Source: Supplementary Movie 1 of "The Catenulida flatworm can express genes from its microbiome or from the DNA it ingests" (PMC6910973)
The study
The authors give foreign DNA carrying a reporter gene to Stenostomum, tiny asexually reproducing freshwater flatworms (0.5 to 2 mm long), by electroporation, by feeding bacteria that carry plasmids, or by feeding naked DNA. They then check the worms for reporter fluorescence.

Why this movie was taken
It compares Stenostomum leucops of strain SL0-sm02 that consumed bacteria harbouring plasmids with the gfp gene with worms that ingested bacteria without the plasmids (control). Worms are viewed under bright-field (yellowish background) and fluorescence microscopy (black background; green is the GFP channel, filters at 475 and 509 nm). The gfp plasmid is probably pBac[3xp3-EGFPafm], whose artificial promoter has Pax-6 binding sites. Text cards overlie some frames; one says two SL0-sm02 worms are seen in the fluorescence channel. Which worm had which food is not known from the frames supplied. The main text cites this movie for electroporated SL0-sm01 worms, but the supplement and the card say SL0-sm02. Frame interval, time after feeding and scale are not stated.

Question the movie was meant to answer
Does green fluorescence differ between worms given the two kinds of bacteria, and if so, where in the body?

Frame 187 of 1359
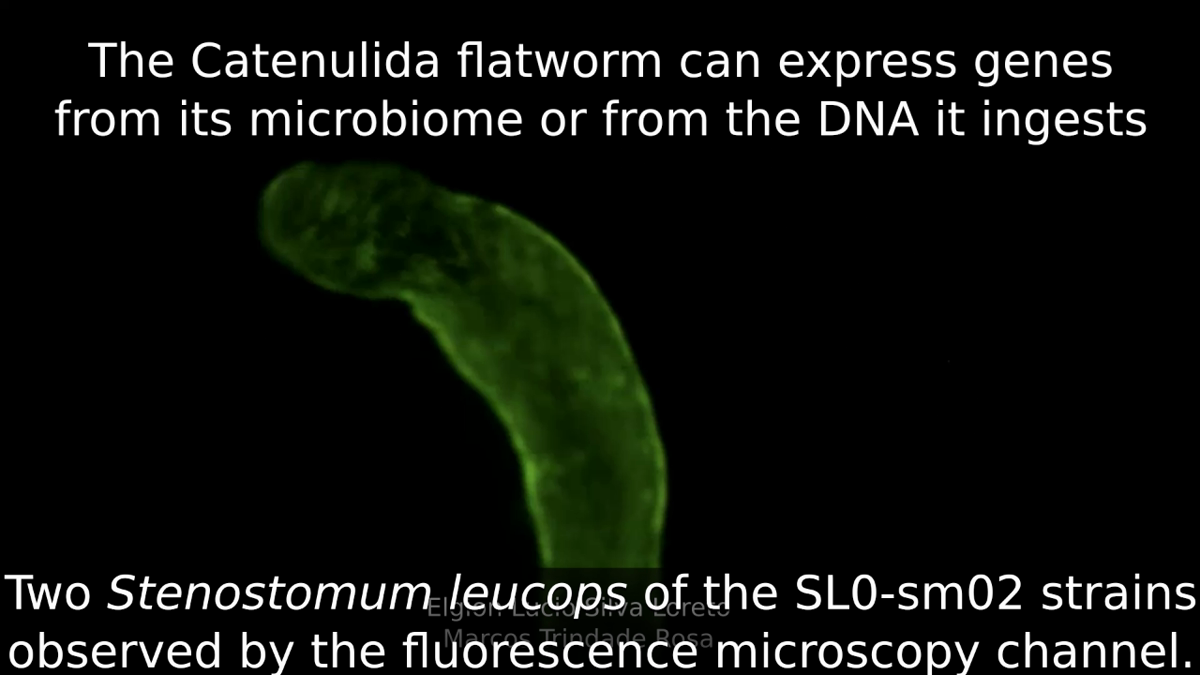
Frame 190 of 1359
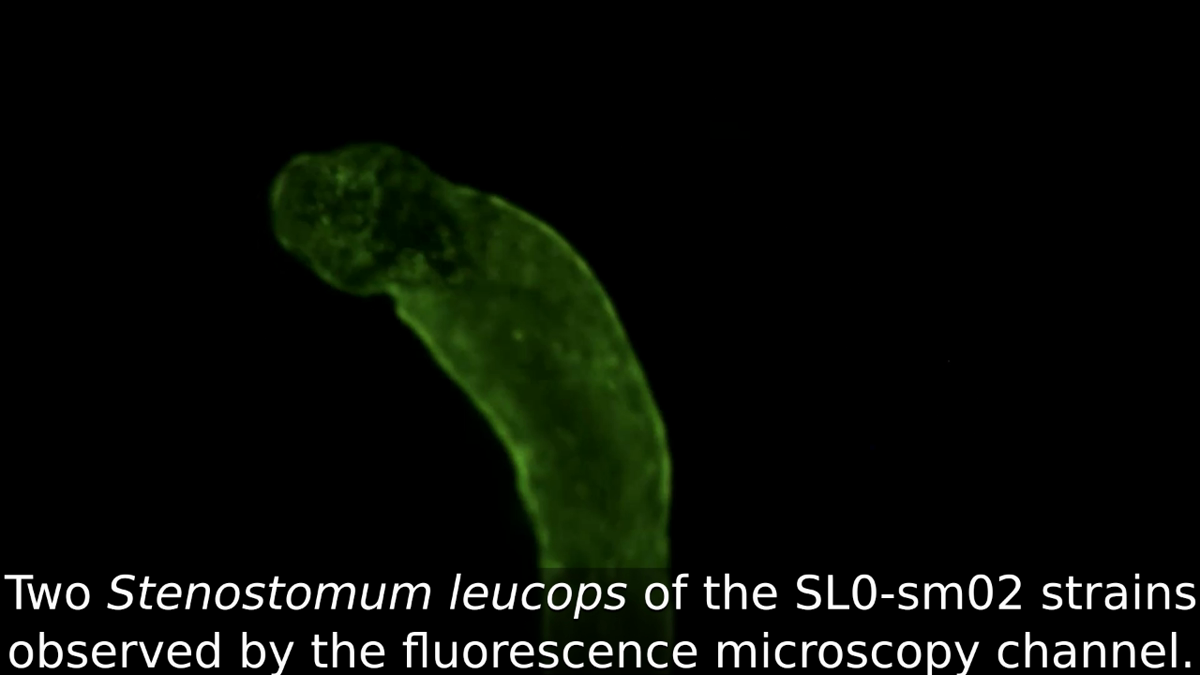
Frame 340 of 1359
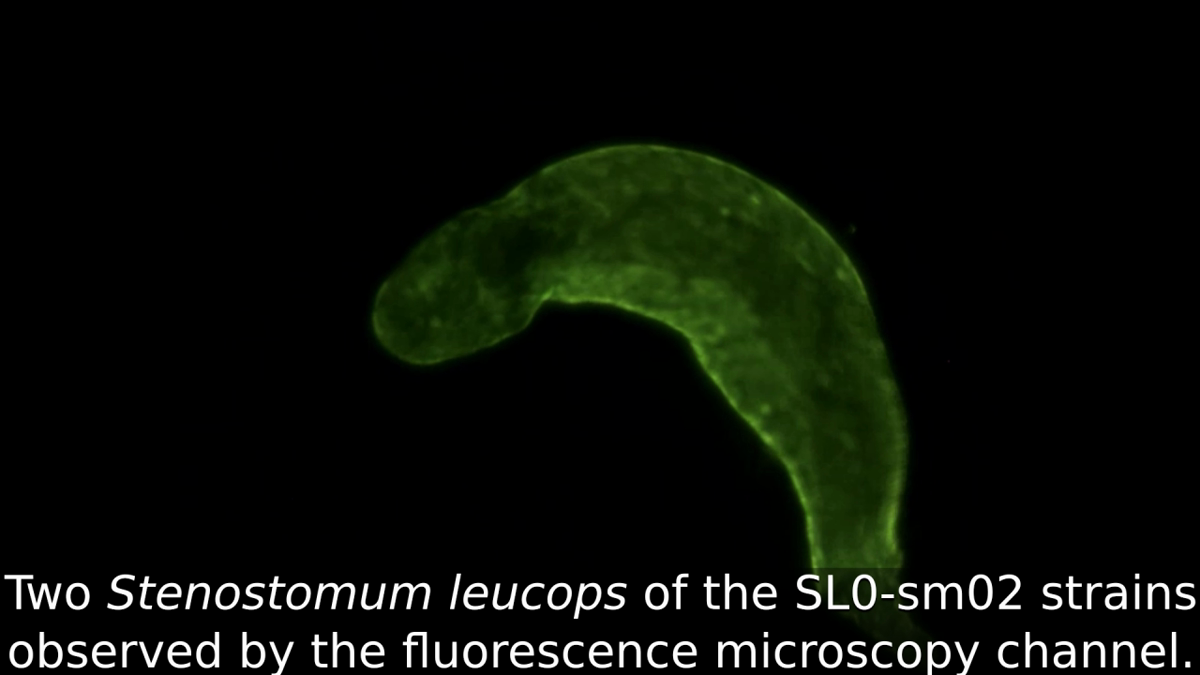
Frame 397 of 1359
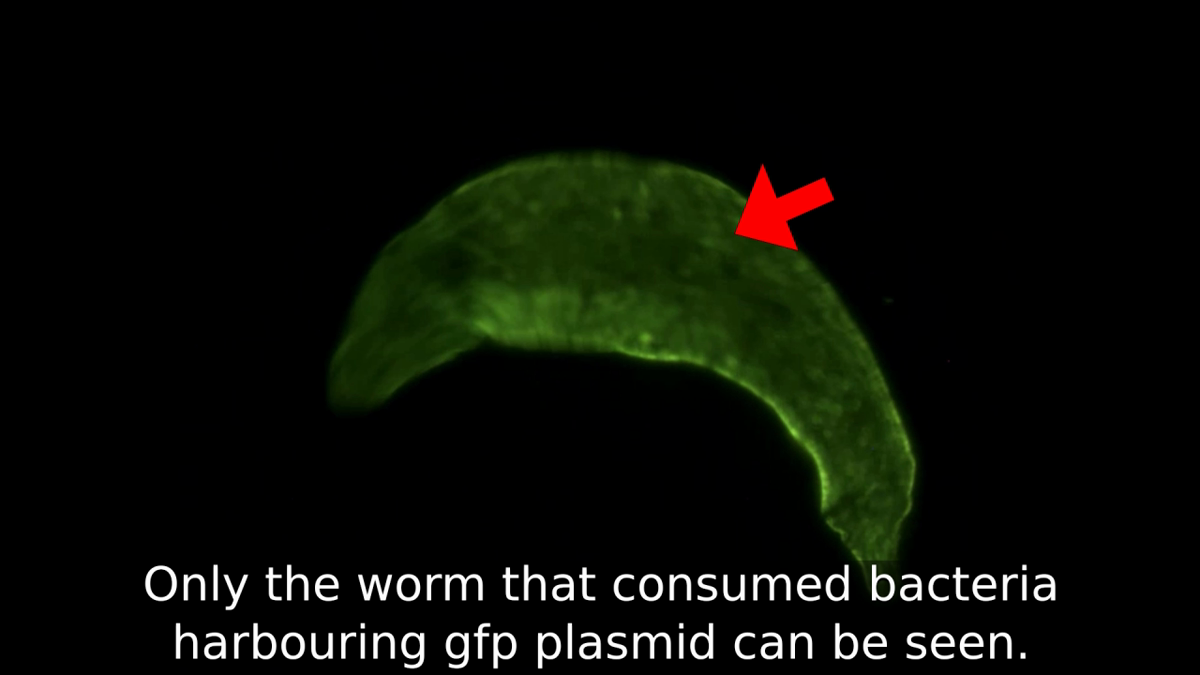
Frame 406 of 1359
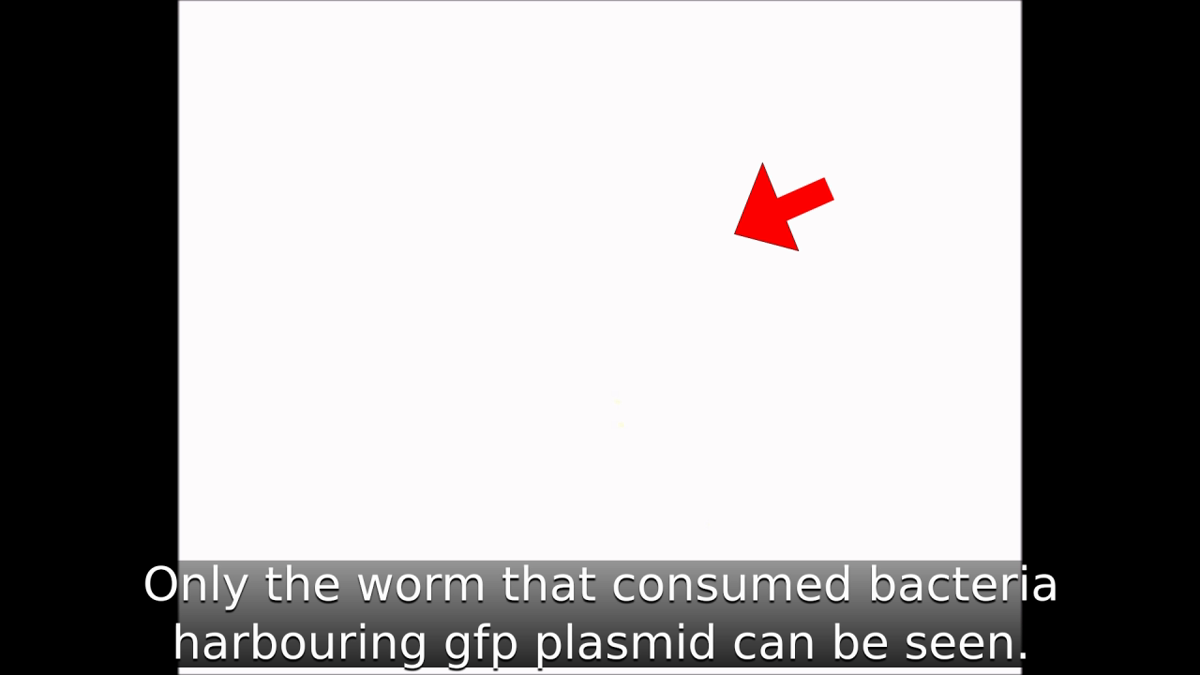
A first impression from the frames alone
One worm emits through head, trunk and tail while its neighbour gives no outline of its own. In both GFP-channel sequences only one worm-shaped body emits, while bright-field before and after shows two. The control's flank lay beside the emitter when the light changed near frame 403, and the control lies along the emitter's convex side at 1228-1345, so both were probably excited together. This argues against autofluorescence shared by all worms. It does not separate GFP made by the worm from GFP made by bacteria or from diet-related fluorescence, because there is one worm per diet and the gut loads differ.

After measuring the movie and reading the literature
Only the gfp-fed worm glows green
In one pair of flatworms lying side by side, only the one fed bacteria carrying a green-fluorescence gene lit up from head to tail, which is what the movie was published to show.

The movie cannot say what makes the worm glow. It has one worm per diet, no spectrum and no matched meals. What it can show is whether the second worm is dark, or merely absent or unlit.

Two Stenostomum lie in one field. One emitting body, and no second, appears in 69 of 69 and 73 of 73 kept GFP frames (46 and 50 non-duplicates). These are repeated views of a single pair. The dark neighbour is present: in frame 403, where green emission and transmitted light overlap, its flank is a line inside the emitter's curve, between the emitter's head and tail. Excitation very probably reached it (inference). Mean green is 52-68 in the emitter and about 0.1 in boxes at the control's bright-field positions. An outline search recovers the emitter itself when its mean green is only 5.3-9.8, so a neighbour at about a tenth of its display brightness should have shown. The background is clipped to zero, my attempt to size the clip failed, and fainter emission is not excluded.

One measurement goes against 'no outline of its own'. A weak glow lies on the control's side in 69 of 69 and 51 of 51 frames, though only 14 of 21 at the start of the second stretch. It fades within 40 pixels and follows the emitter's edge, so scatter is likelier than control autofluorescence.

For this pair, autofluorescence equal in both worms is therefore unlikely. The reader was right that the movie does not identify the source: the emitter's gut is denser, its trunk is very slightly yellower than its head at matched brightness in 11 of 11 bins, and its diffuse glow with a dimmer head is not the pattern most E. coli-fed worms show in Fig. 5C. The paper goes further: dark controls, dark plasmid-bearing bacteria, fluorescence after naked plasmid or PCR product, green cytoplasm in dissociated cells, and gfp-free plasmid controls. I put GFP in worm tissue at 0.6, meal- or condition-related autofluorescence at 0.28, bacterial GFP at 0.09 and a lighting or focus failure at 0.03.

The result is not new. The movie's card states it, the legend describes it and the text reports whole-body GFP. I found no independent Stenostomum repeat; in Schmidtea, plasmid reporters are weak and transient. Card and legend disagree on whether the control ate bacteria, which limits it as a matched control.

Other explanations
1. Meal- or condition-related autofluorescence, about 0.28. For: emitter's gut is fuller (red/green optical density 0.32/0.35 against 0.25/0.28, one box per worm); yellow-green hue, R/G 0.43-0.55; Fig. 4A gut yellowish, rim green; C. elegans gut and cuticle autofluorescence overlaps GFP. Against: Fig. 1D2 is a dark control with a full gut, though electroporated and not fed bacteria; head and tail also glow; R/G of head and trunk at matched G differs by only 0.005-0.034, trunk always higher (11 of 11 bins). That small, consistent shift leans toward a yellower trunk and is not a spectrum.
2. GFP made by bacteria in the worm, or absorbed from them, about 0.09. For: stable glow follows E. coli persistence. Against: Fig. 4D bacteria are dark (exposure not stated) and naked DNA suffices.
3. Control unlit or out of focus, about 0.03. Against: frame 403 and sharp bright-field soon after.
4. Both emit and the display clips the dim one: allowed only below about 10% of the emitter; the contrast stays.
5. One-sided glow (a separate question): light scattered from the emitter about 0.8 (inferred from decay with distance); faint control autofluorescence about 0.2.

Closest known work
PMC6910973 (source; opened) is the nearest: same strain, diets, movie and conclusion. Nothing biological is left as new; only the pixel check is added (one-body count, frame-403 co-location, detection limit).
PMC13563047 (passages read): in Schmidtea mediterranea plasmid NanoLuc is low and transient, and even after TBK1/MRC1 knockdown too weak for robust detection of fluorescent reporters. Same question of plasmid expression in a flatworm; differs in species, delivery by injection, and reporter.
PMC11708769 (passages read): C. elegans gut and cuticle autofluorescence overlaps GFP; supports the rival, in another animal.
PMC3471854 (abstract only): autofluorescence in GFP filters in Leishmania tarentolae.
PMC4571025 (abstract only): transient GFP in a tapeworm after microinjection.
My searches found no independent Stenostomum repeat and no Stenostomum autofluorescence study.

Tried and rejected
A hidden control outline at 8x green gain, a low display range and log of averaged frames: only an emitter-hugging glow. Hue to separate gut autofluorescence from GFP: small consistent shift, not decisive. Black-clip offset from the 913-919 brightness step: failed through motion. Frames 757-915 as biological brightening: rejected as an exposure, lamp or edit ramp, since the 913-916 step is abrupt. Glow asymmetry in the dim ramp (17 of 41): not used, because captions enter that region. One script crashed and was rerun.

